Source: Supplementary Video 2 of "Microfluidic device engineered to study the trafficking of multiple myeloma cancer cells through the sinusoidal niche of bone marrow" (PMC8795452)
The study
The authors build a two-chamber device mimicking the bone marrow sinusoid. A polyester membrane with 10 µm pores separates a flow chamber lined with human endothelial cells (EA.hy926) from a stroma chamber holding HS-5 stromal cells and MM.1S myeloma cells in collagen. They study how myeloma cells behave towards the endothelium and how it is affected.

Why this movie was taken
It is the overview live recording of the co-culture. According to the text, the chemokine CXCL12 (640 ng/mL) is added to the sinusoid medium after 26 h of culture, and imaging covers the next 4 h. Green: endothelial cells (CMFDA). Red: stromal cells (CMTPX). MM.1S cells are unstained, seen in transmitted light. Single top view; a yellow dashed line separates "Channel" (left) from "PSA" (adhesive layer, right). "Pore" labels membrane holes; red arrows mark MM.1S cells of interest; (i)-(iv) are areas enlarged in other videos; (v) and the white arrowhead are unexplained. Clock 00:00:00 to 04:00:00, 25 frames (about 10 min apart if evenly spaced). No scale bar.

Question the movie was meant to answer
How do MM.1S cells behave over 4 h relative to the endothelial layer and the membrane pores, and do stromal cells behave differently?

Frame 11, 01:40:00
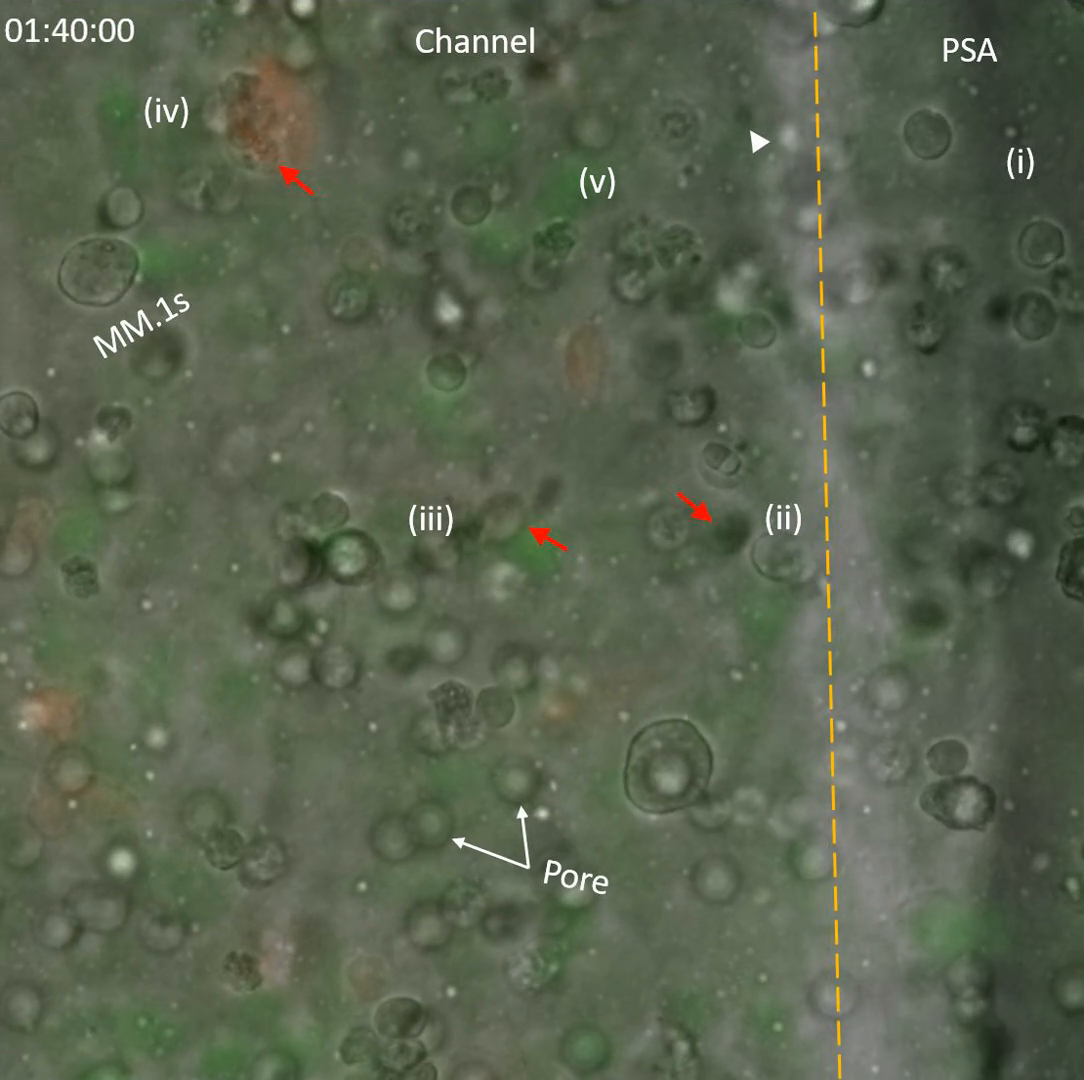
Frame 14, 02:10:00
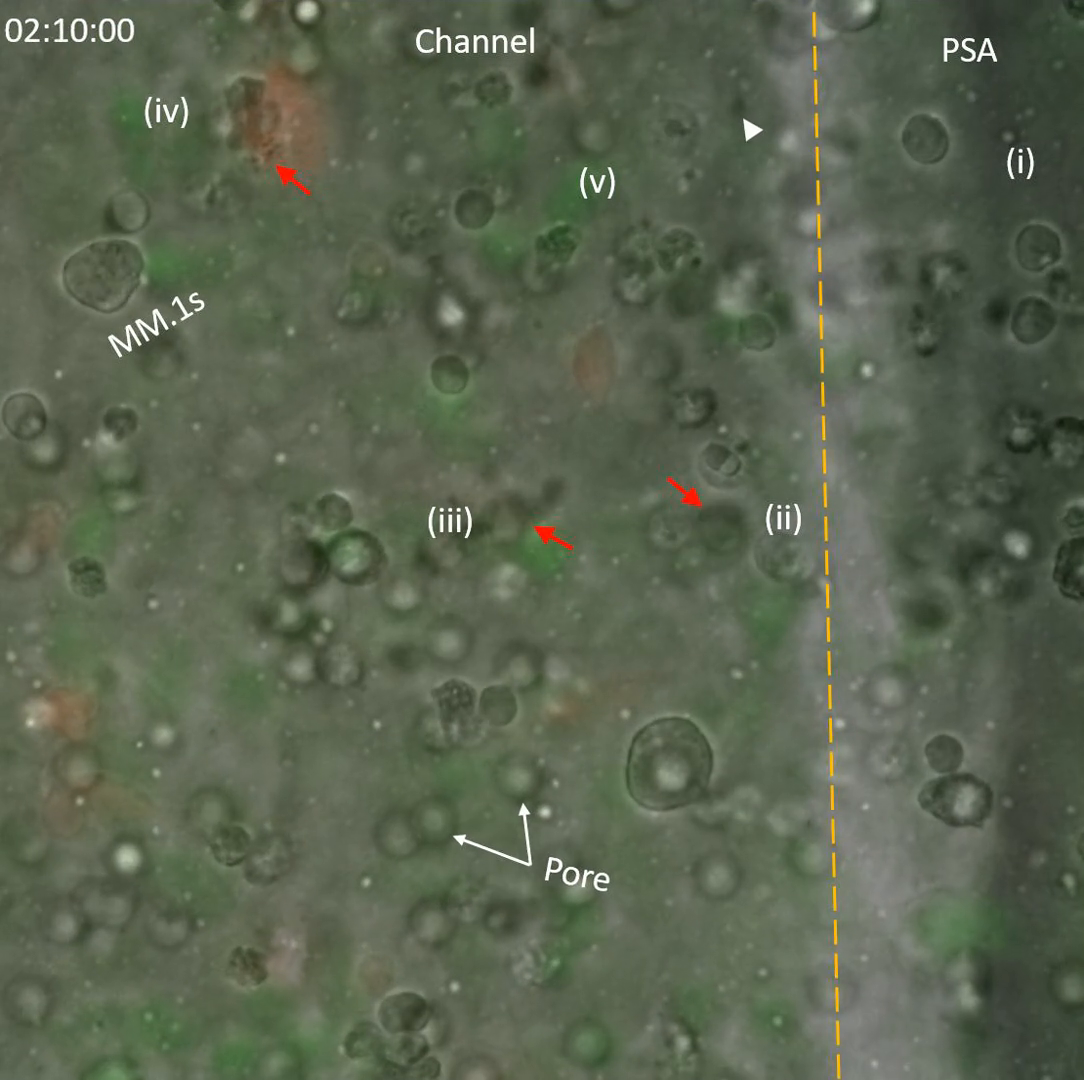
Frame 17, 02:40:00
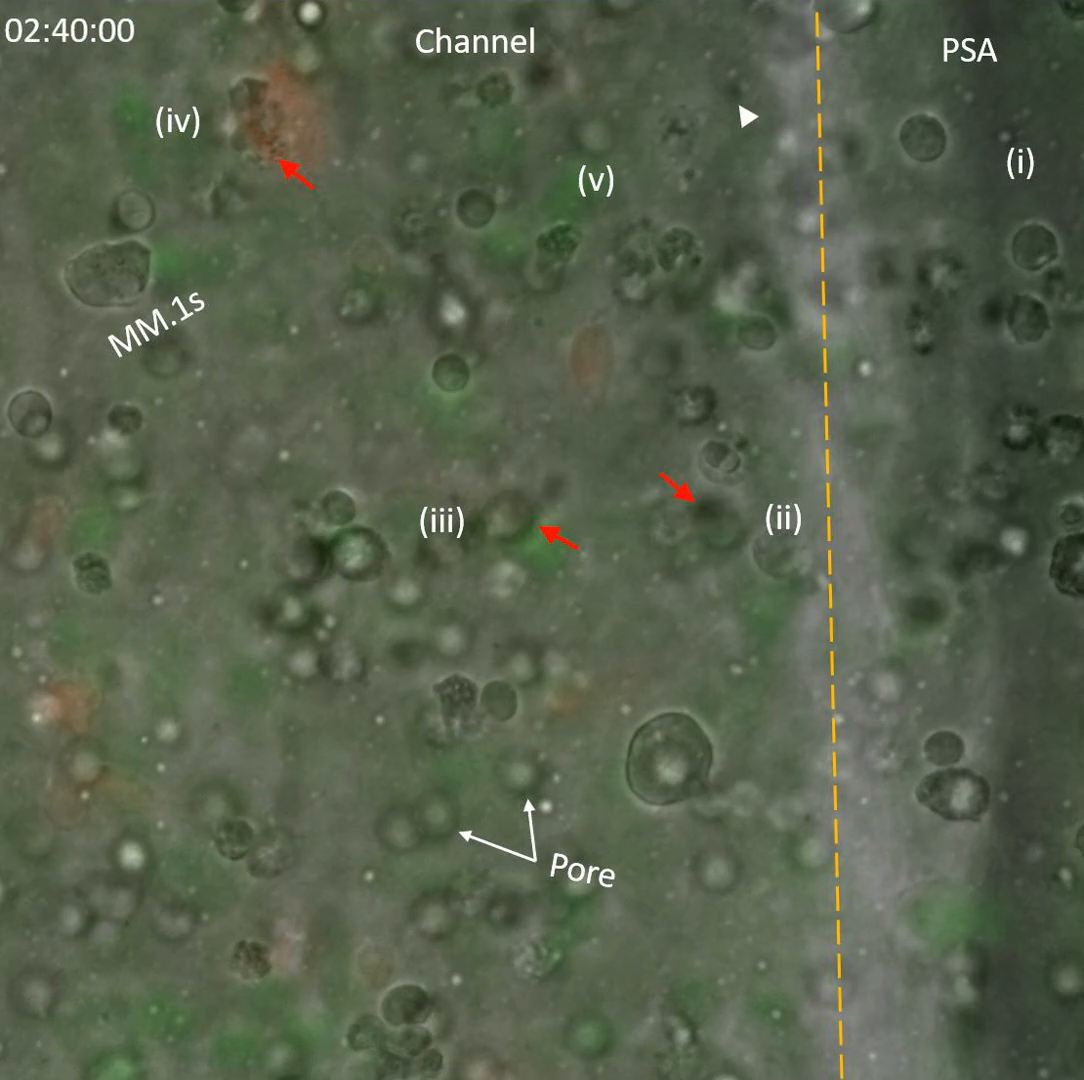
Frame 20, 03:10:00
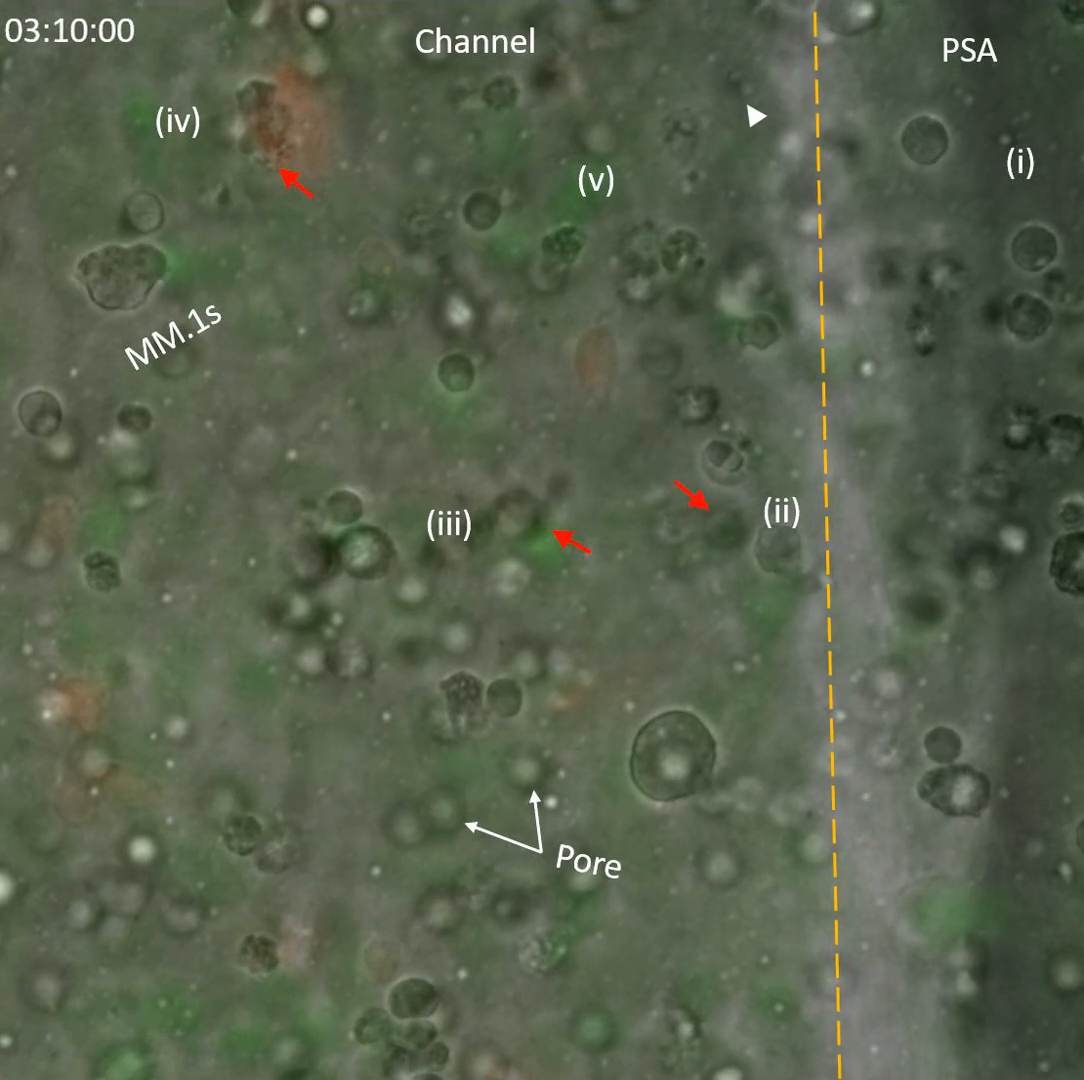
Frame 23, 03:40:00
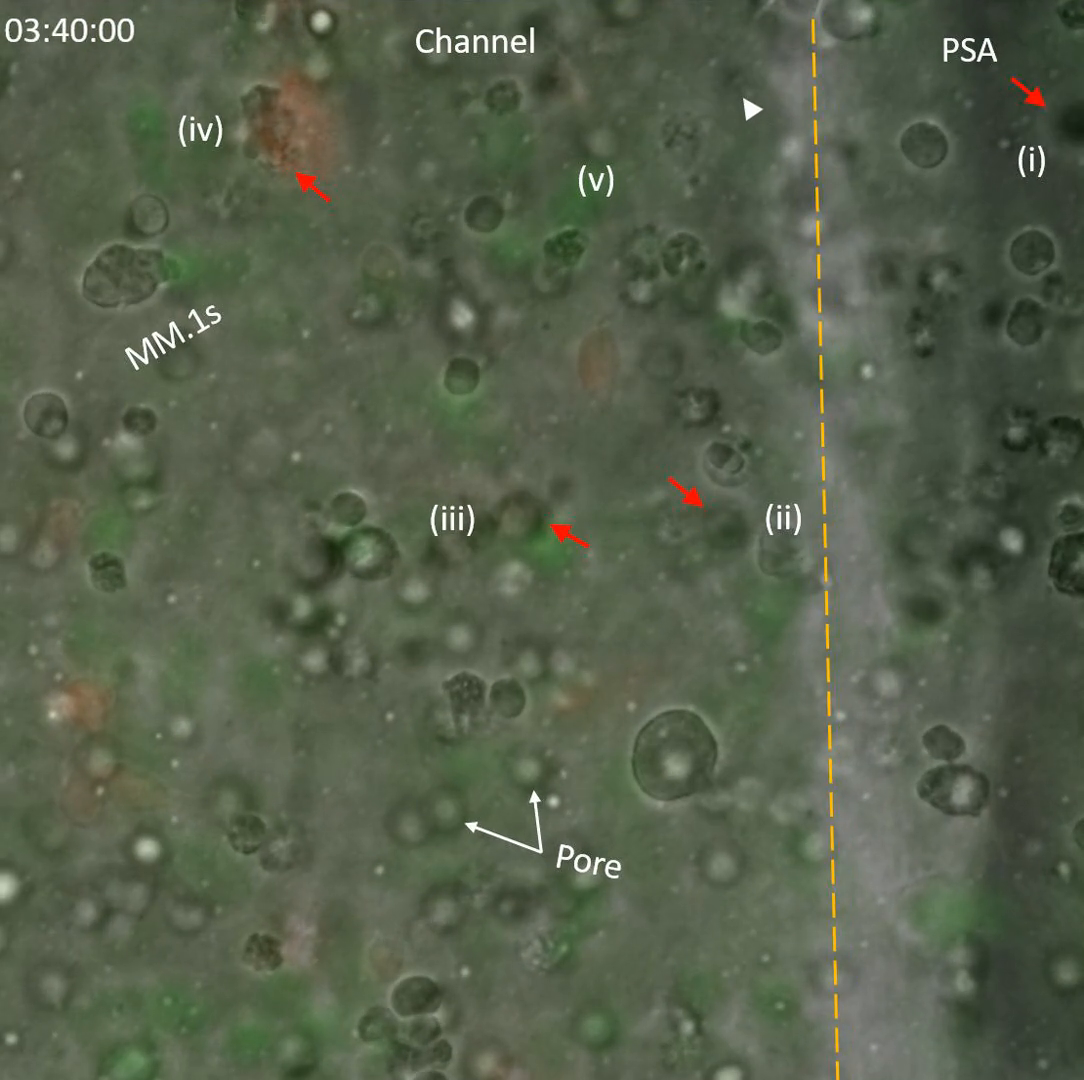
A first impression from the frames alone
Giant round cell switches to repeated reshaping and ends drawn out toward an endothelial patch. Seen: the cell is round and smooth early on. Its outline becomes blunt-cornered by about 02:10, blocky by 02:40, indented near 03:10, and angular with a tapered end at the CMFDA patch by 04:00. A small round neighbour changes much less, so focus alone is a poor explanation. Inference: delayed cortical activation or polarisation toward an endothelial cue, occurring hours after CXCL12 addition and without pore entry. Its unusual size also allows a polyploid myeloma cell or a poorly stained adherent cell starting to spread.

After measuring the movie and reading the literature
Large round myeloma cell turns lumpy and lobed
One unusually large cell labelled as myeloma (1 of 10 cells outlined) stays smooth for about two hours, then becomes lumpy and drawn out without leaving its place; the movie cannot tell whether it is starting to move or to die, or whether the blood-vessel cell seen next to it plays any part.

The deciding tests are missing: there is no movie without CXCL12 or endothelium, no death, DNA or actin label and no depth stack. Cause is therefore untested, and everything below concerns one cell in one field.

A large cell labelled MM.1S, beside a green endothelial patch, really does change shape. It is a smooth near-circle until about 01:50, cornered from 02:00, blocky by 02:40, indented by 03:10 and drawn out with a lobe over the green patch at the end. Corrected for scale drift, circularity falls from 0.97-0.99 to about 0.8 and aspect ratio rises from about 1.1 to 1.7, while area and position hardly change (last four frames traced by hand). It is the only one of 10 outlined cells with so large and lasting a change.

Video 6, filmed at another focal plane, has the same cell in its corner, turning from round to cornered to lobed at matching times. This excludes a focus effect, as does flat rim contrast, but it is not a second example. One trap was avoided: all cells seem to lose a fifth of their area because the file is zoomed out by about 11%.

The endothelial link is not supported. For it: the late extension points at the patch, the underside retracts, and the two cells with the most green beside them are the clearest early reshapers. Against it: the patch meets the outline from the first frame and never changes, is blurred while the cell is sharp, and early corners and blebs point elsewhere. Two of five cells beside green reshape, and two of five without green become lumpy late, though only mildly. This is too few to exclude a link.

The narrow reading is that one stationary cell begins lobing or blebbing. Motile activation and early stress or death are about equally likely. Another cell in the field turns into granular remnants during the recording, but the large cell neither shrinks nor breaks up. Its identity rests on the authors' label.

The paper uses the videos to show migration towards endothelium; the passages and Figs 6 and 7 that I opened do not report this cell, and the Fig S6 image could only be read as a legend. Myeloma cells becoming polarized within 2.5 h on integrin ligands is published (PMC5154350). What is left as new is one unexplained case, hence modest interest.

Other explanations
1. Guidance by the endothelial patch (about 10%). For: largest extension at 0-30 degrees, patch at about 13 degrees; cells with the two highest green values are the ones that reshape earliest. Against: patch abuts the outline from frame 1 and never changes; it is blurred while the cell is sharp, so contact may be overlap in projection; earlier deformations point elsewhere; 3 of 5 cells beside green stay round.
2. Stress, phototoxicity or early death (about 40%). For: late lumpy look in 2 of 5 cells away from green; a round cell near the top at frame 5 is reduced to granular remnants from about frame 10 (this could partly be focus). Against: no shrinkage or fragmentation by 04:00; most outlined cells stay round; no death marker.
3. Motile activation without patch guidance (about 30%). For: elongation, lobing. Against: centroid does not travel.
4. Osmotic shrinkage (under 3%): apparent 20% area loss is file zoom.
5. Focus drift (under 3%): rim contrast flat, Video 6 agrees.
6. Mitotic or failed division (about 5%): large and round, crease at frame 25; but slow irregular change, no DNA label.
Identity is a separate question: an unstained or weakly stained stromal/endothelial cell, a fused or a polyploid cell are all possible (not MM.1S about 10%); only the authors' label and absence of dye support MM.1S.

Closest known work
Nearest opened: PMC5154350 (passages). CAG myeloma cells on fibronectin or VCAM-1 become highly polarized with an active lamellipodium within 2.5 h when heparanase is high. Same: myeloma cell going to a polarized shape within hours. Differs: many plated cells, mechanism tested, directional migration; here one lobed cell that does not travel. Left as new: only that a single large labelled MM.1S cell in this device does something of this sort late in the recording, cause untested.
PMC8795452 (source, passages): cites CXCL12-induced pseudopodia in myeloma cells.
PMC11466647 (passages): slow and motile plasma cells in mouse marrow; speeds, not shape switching.
PMC8069569 (word search, no match for shape terms).
PMC9337749 (not opened, abstract): blebs in amoeboid migration, general mechanism.
Searches found no closer case; they cover open titles and abstracts only.

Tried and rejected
Field-wide shrinkage of about 20%: a display zoom drift, since distances between cells fall about 10% in step. Focus drift: rejected by rim contrast and Video 6. Change in the green patch at onset: none. Association of reshaping with green neighbours: none (2 of 5 against 2 of 5), too small to exclude one. Values not used because the outline failed: big cell frame 1 in a check and frames 22-25; first small-neighbour tracking; PSA2 and PSA3 frame 1 and 'left' before frame 13 in a check. Video 6 threshold areas are cut by the image edge and uneven brightness; only the shape sequence is used. No micrometre sizes are claimed.

